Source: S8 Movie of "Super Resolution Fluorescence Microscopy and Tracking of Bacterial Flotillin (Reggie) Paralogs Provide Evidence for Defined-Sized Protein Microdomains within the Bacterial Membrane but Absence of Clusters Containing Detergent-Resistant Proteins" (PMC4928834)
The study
The authors use super-resolution imaging, time-lapse microscopy and particle tracking in live Bacillus subtilis to examine the size and movement of assemblies of the flotillins FloA and FloT, and how these relate to other membrane proteins found in the detergent-resistant membrane fraction.

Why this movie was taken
It is one of a set of two-colour time lapses pairing a flotillin with another membrane protein. Late exponentially growing cells express FloT-CFP from the ectopic amy locus (xylose-inducible) and KinC-YFP, a membrane signalling kinase, from its original locus. Each coloured focus reports an accumulation of one tagged protein. The signals are shown in red and green over a grey image of the cell outline; in a still figure of the same pair KinC-YFP is red and FloT-CFP green, but the colours are not stated for this movie. Single panel, 15 frames, 200 ms intervals, played at 6 frames/s. No clock or scale bar is visible.

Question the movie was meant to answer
How are the FloT and KinC signals positioned relative to each other, and how does each behave over time?

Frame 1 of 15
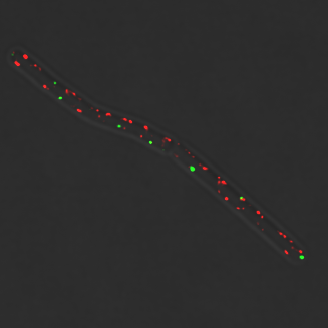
These are Bacillus subtilis cells in a chain. The outline pinches near the middle, probably at a division site; other septa may be unresolved. FloT is a flotillin, a membrane-anchored scaffold protein that oligomerises into assemblies thought to organise the fluid bilayer and help other membrane proteins meet or assemble; in other work its effect on fluidity is well supported, while its help in assembling partners is debated (PMC7360373). KinC is a sensor histidine kinase that, in other work, feeds phosphate into the pathway leading to Spo0A and biofilm matrix genes, and its activity has been linked to flotillins. If KinC resided stably in FloT assemblies, the two should overlap and travel together. Sampling every 200 ms for about 3 s tests this on the timescale of membrane diffusion, too short for growth to matter.

At the start, both proteins are concentrated in discrete patches, mostly along the cell flanks. One population is sparse, with seven clear foci and a couple of faint ones; the other has 30 or more, varying in size. If the assignment matches the published still, the sparse foci are FloT and the numerous ones KinC. Most FloT foci stand apart from KinC; one in the cell beyond the pinch partly overlaps a KinC focus, and another sits beside one at the chain's end. A single frame cannot separate binding from chance proximity, which is likely among so many KinC foci.

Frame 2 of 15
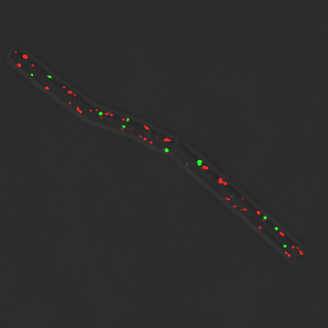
FloT foci turn over within 200 ms, whereas the stronger KinC accumulations largely hold their places, so the two do not behave as one stable complex. No clear FloT focus reappears at its previous spot. The largest, just beyond the pinch, probably moved about half a cell width toward the opposite flank, coming to rest beside a KinC patch that hardly shifted. FloT is gone from the earlier overlapping pair, where only a weak KinC focus remains, and from the chain's end, where KinC persists as a short arc. Those contacts were therefore brief, and may have been chance crossings.

Clear FloT foci rise from seven to ten, including a bright one at the pinch. This is too fast for new synthesis; assemblies probably slid around the cell into focus, although clustering could contribute. Weaker KinC foci also change, so KinC is not wholly fixed. If the channels were recorded sequentially, FloT's speed could itself separate partners in the image.

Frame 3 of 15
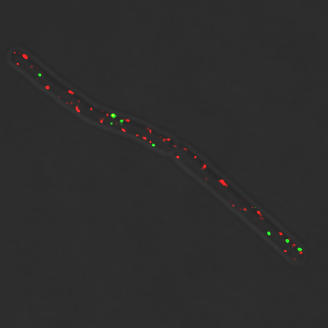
FloT keeps redistributing while the strong KinC accumulations stay put, which further argues against one stable complex. The clearest test is just beyond the pinch: the largest FloT assembly is gone, but the KinC patch it sat beside remains in almost the same place. It has no obvious destination nearby, so it probably slid around the cell out of focus, although dispersal is possible.

Contacts also form. A FloT focus at the bend now overlaps a KinC signal, where a weak KinC focus already stood in the previous frame. The FloT focus at the pinch probably moved over half a cell width back along the flank, to lie beside a KinC focus that was already there, and two FloT foci near the chain's far end touch KinC. FloT arriving at KinC already in place fits these cases, but among so many long-lived KinC foci a randomly moving FloT would do the same, and 200 ms cannot show whether they bind.

Clear FloT foci fall from ten to eight, so the earlier rise was not sustained accumulation. Several weaker KinC foci appear near the pinch, showing that a more mobile or fluctuating KinC pool coexists with the persistent patches.

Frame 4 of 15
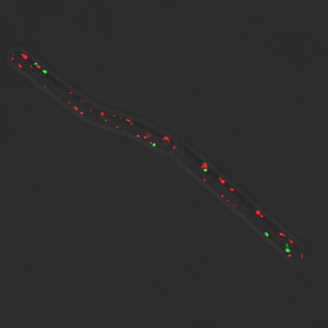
FloT shows two behaviours over this interval: some assemblies relocate or vanish from view, while others pause. At the bend, the FloT overlapping KinC and its two neighbours are lost, leaving one faint FloT focus nearby and a weak KinC focus at the former overlap, so that contact did not last. Near the pinch, however, a FloT focus and its adjacent KinC focus both hold position, so some neighbouring pairs survive at least 200 ms. Another FloT focus near the chain's far end also barely moves with no KinC beside it, so a FloT pause does not require visible KinC; local confinement or chance could explain it.

Beyond the pinch, FloT appears against a KinC patch that was already there, as the patch grows to about twice its area. KinC is not wholly stable either: two strong KinC foci left of the bend fade markedly while others persist, so uniform bleaching is unlikely, and dispersal or movement out of focus is more probable.

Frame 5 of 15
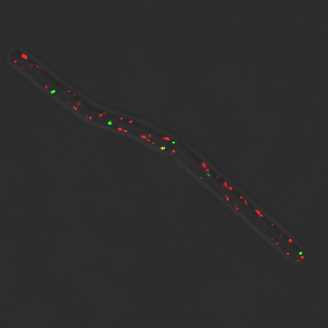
FloT assemblies keep redistributing, but one pair now raises the possibility of brief joint travel with KinC. Near the pinch, the FloT focus that had paused beside a weak KinC focus is probably the one now about half a cell width closer to the pinch, partly overlapping KinC where none was visible before. Weak KinC signal remains at the old site, so FloT may instead have met different molecules, or a KinC pool may have split.

Beyond the pinch, FloT dims and shifts slightly while the neighbouring KinC patch stretches toward it; they stay close without overlapping. At the chain's far end, FloT that had lain between two KinC foci is gone while both KinC foci stay; a FloT focus about three quarters of a cell width away, beside KinC already near the pole, may be the same assembly. The isolated FloT that had paused there disappears, so its pause was brief. KinC patches at the opposite pole and beside the pinch persist.

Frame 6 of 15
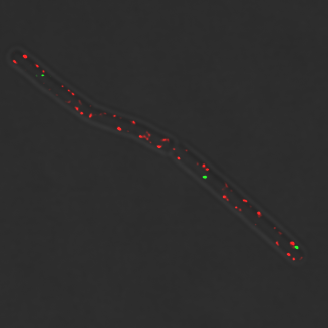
FloT keeps exchanging neighbours, and the pair that hinted at joint travel has come apart. Near the pinch, the overlapping FloT is gone while KinC stays bright at almost the same place, so that overlap was brief, though this does not rule out co-movement before it. At the chain's far end, FloT has probably backtracked about a third of a cell width from the pole to touch a KinC focus on the flank. This was one of two KinC foci that flanked FloT two samples ago; the other, which had been slightly closer, now stands without FloT. The touched KinC focus also appears slightly nearer FloT, while the polar one fades. Reversal fits diffusive wandering, although weak attraction or confinement is possible.

Beyond the pinch, FloT becomes clearer and shifts slightly away from a KinC pair that holds position, probably as it comes into focus. FloT foci halve from six to three; bleaching, movement out of focus and dispersal could all contribute. A strong KinC patch farther along the same flank also fades here, either dispersing or leaving focus; one sample cannot tell which.

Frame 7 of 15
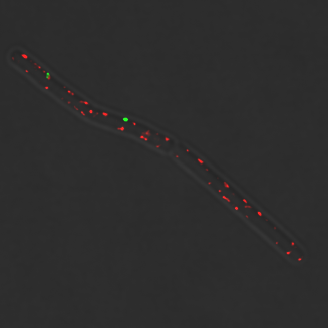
FloT assemblies again turn over faster than the stronger KinC accumulations. At the chain's far end, the FloT touching KinC is gone while that KinC focus stays, smaller but in place, so the contact did not last. Beyond the pinch, the bright FloT also vanishes as the KinC pair beside it is replaced by one strong patch slightly nearer the pinch, with weak KinC at the old site. KinC has therefore shifted or redistributed there without visible FloT. Farther along, the KinC patch that had faded is strong again at its former place, so it more probably left focus briefly, or thinned and regathered, than dispersed for good.

Between bend and pinch, a bright FloT focus appears without touching KinC. It lies about five cell widths from the lost one and across the pinch, so it more likely slid into focus than travelled there.

Near the opposite pole, FloT has probably moved about a quarter of a cell width to partly overlap a KinC signal not visible there before. Both may have converged, or KinC came into focus; one frame cannot establish binding. Only two clear FloT foci remain.

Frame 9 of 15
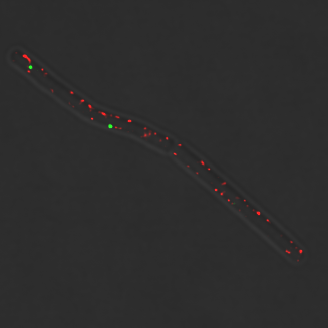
FloT again trades partners faster than KinC dissolves, and one meeting lasts at least two samples. Near the opposite pole, the FloT overlapping KinC in the last note comes apart within 200 ms: KinC remains while only a faint FloT lies to one side, so that overlap was brief. A brighter FloT then meets the persistent polar KinC patch. By the current frame it has probably stepped about a third of a cell width inward, as the KinC patch stretches into an arc toward it. FloT now lies between the arc and a second, small KinC focus that was already on the opposite flank. It stays close to both without overlapping, so weak attraction or a shared confining region is possible, but so is chance.

Between bend and pinch, the bright FloT disappears for one sample, then a similar one appears near the opposite flank. The same assembly could have slid around the cell out of focus, though its identity is unproven. The neighbouring strong KinC patch, intact before FloT appeared, is now only weak foci beside it; dispersal or movement out of focus could explain this without FloT acting on it.

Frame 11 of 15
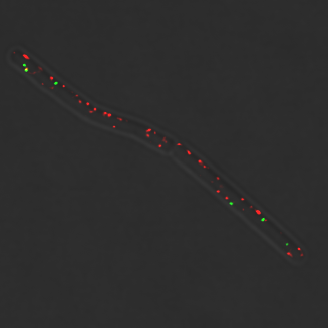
FloT now lingers at several sites, so some FloT–KinC contacts outlast a single 200 ms sample. Near the pole left of the bend, the FloT beside the KinC arc gives way to two foci, one overlapping weak KinC and one touching the small KinC focus already there. A bright overlap persists in almost the same place one sample later, but the other foci rearrange so closely that a partner exchange is possible. The polar KinC arc shrinks back to a compact patch.

Farther inward, FloT appears between two KinC foci, then brightens with little movement without overlapping either. Beyond the pinch, FloT grows from a trace into a clear focus over about 400 ms beside a row of KinC foci. Local confinement or weak attraction could hold these neighbours together, but KinC is dense enough for chance proximity.

FloT clearly remains mobile: the bright focus near the bend vanishes while KinC beside it remains. Clear FloT foci rise from two to six, probably through movement into focus or clustering.

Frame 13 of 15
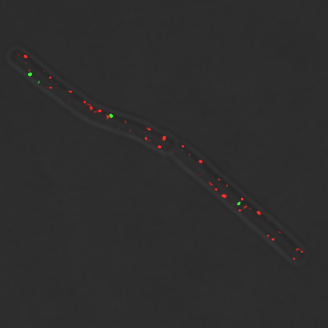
FloT's lingering proves short-lived: within 200 ms clear FloT foci fall from six to two, then return to four, so the earlier rise was not lasting accumulation. Near the pole left of the bend, both FloT foci vanish while weak KinC stays at the former overlap; a bright FloT then appears a short way inward. It may be the same assembly returning to focus, or another.

Beyond the pinch, one probable FloT track offers the clearest approach so far. FloT shifts nearly half a cell width, then turns toward the opposite flank and stops beside, not over, a KinC focus that held position throughout. The KinC patch it moved away from grows meanwhile, so that growth does not need FloT alongside. Farther out, FloT is lost beside a strong KinC patch that stays.

KinC is mobile too: patches beside the pinch smear, then re-form as compact foci. At the bend, FloT appears against a KinC cluster already there, again fitting arrival, though chance proximity remains possible.

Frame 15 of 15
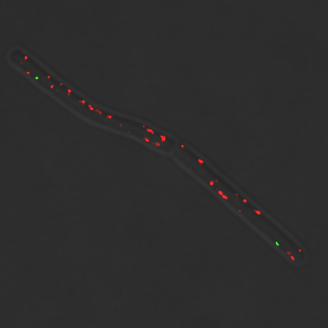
FloT makes two more brief contacts and then leaves KinC behind. Near the pole left of the bend, two FloT foci, possibly the pair already there, come to lie beside two KinC foci that were already in place, one touching and one with a small gap. Within another 200 ms both KinC foci remain, while only one smaller FloT lies back toward the pole. At the bend, FloT vanishes but KinC persists, smearing and then compacting. Beyond the pinch, the FloT that stopped beside KinC drifts slightly, dims and disappears, so that was only a pause. A FloT near the chain's far end appears after the nearest KinC pair had already faded.

Over about 3 s, FloT and KinC thus mostly occupy separate assemblies, without clear sustained co-travel. About 62% of KinC foci, but only 6% of FloT foci, have a match within a fifth of a cell width 200 ms later; chance alone would give about 33% and 5%. FloT lies no closer to KinC than random placement along the chain predicts, so most contacts could be coincidence. This does not exclude transient signalling encounters, which proximity cannot reveal. Only two FloT foci remain from seven; bleaching may contribute, alongside movement out of focus.

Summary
FloT flotillin assemblies and KinC kinase accumulations share the membrane of this *Bacillus subtilis* chain but behave mostly as separate populations. Assignment follows the published still: sparse foci are FloT, numerous ones KinC. At 0 s, seven clear FloT foci mostly stand apart from KinC. By 0.2 s few FloT foci can be matched, whereas strong KinC patches largely hold position. FloT then touches KinC repeatedly and separates: beyond the pinch around 0.6 s, and near the chain's far end at 1.0 s. Clear FloT foci peak at ten at 0.2 s, fall to two by 1.2 s, reach six at 2.0 s, drop to two at 2.2 s, and end at two. That recovery is too fast for synthesis and probably reflects assemblies sliding around the cell into focus, or clustering. KinC is not fixed: patches smear, compact and fade, and some return at the same place. This fits fast-changing FloT among slower kinase clusters, which could permit brief interactions, but no signalling was measured.

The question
Partly answered. FloT and KinC are mostly separate, with occasional contact or partial overlap. Frames 1, 3, 5, 10 and 11 each show a small overlap; frame 4 shows contact beyond the pinch and frame 6 at the far end. Frame 15 shows both remaining FloT foci apart from KinC. About a third of FloT foci have a KinC centre within roughly a quarter of a cell width, as random placement along the chain predicts, so neither attraction nor avoidance is detectable here. Within a fifth of a cell width, 62% of KinC foci but only 6% of FloT foci have a match 200 ms later (about 33% and 5% expected by chance). Frames 4–5 hint at joint travel, but frame 6 does not sustain it. Sampling is too coarse to track FloT securely, the display is thresholded and nearly saturated, sequential channel recording could separate true partners, and only one chain is shown.

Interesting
First, KinC occupies certain sites throughout, including one near the pole left of the bend and one far beyond the pinch (all 15 frames). Local anchoring or confinement could retain it. I am sure of the occupancy, not that the same molecules stay; local photobleaching recovery and single-molecule tracking would test this.

Second, this FloT turns over far faster than in the companion FloT-YFP movie, where most foci are found again in nearly the same place 400 ms later. Level of expression, the tag, or a weak signal crossing the display threshold could explain this; confidence in any one is low. Unthresholded images and FloT-CFP imaged alone would test it.

Third, KinC beside the pinch is stronger on one side, but KinC foci are no denser there than elsewhere along the chain, so recruitment to a new septum or young pole is not supported. The asymmetry could reflect different neighbouring cells. Membrane dye, a division marker and many cells aligned by septum age would help.

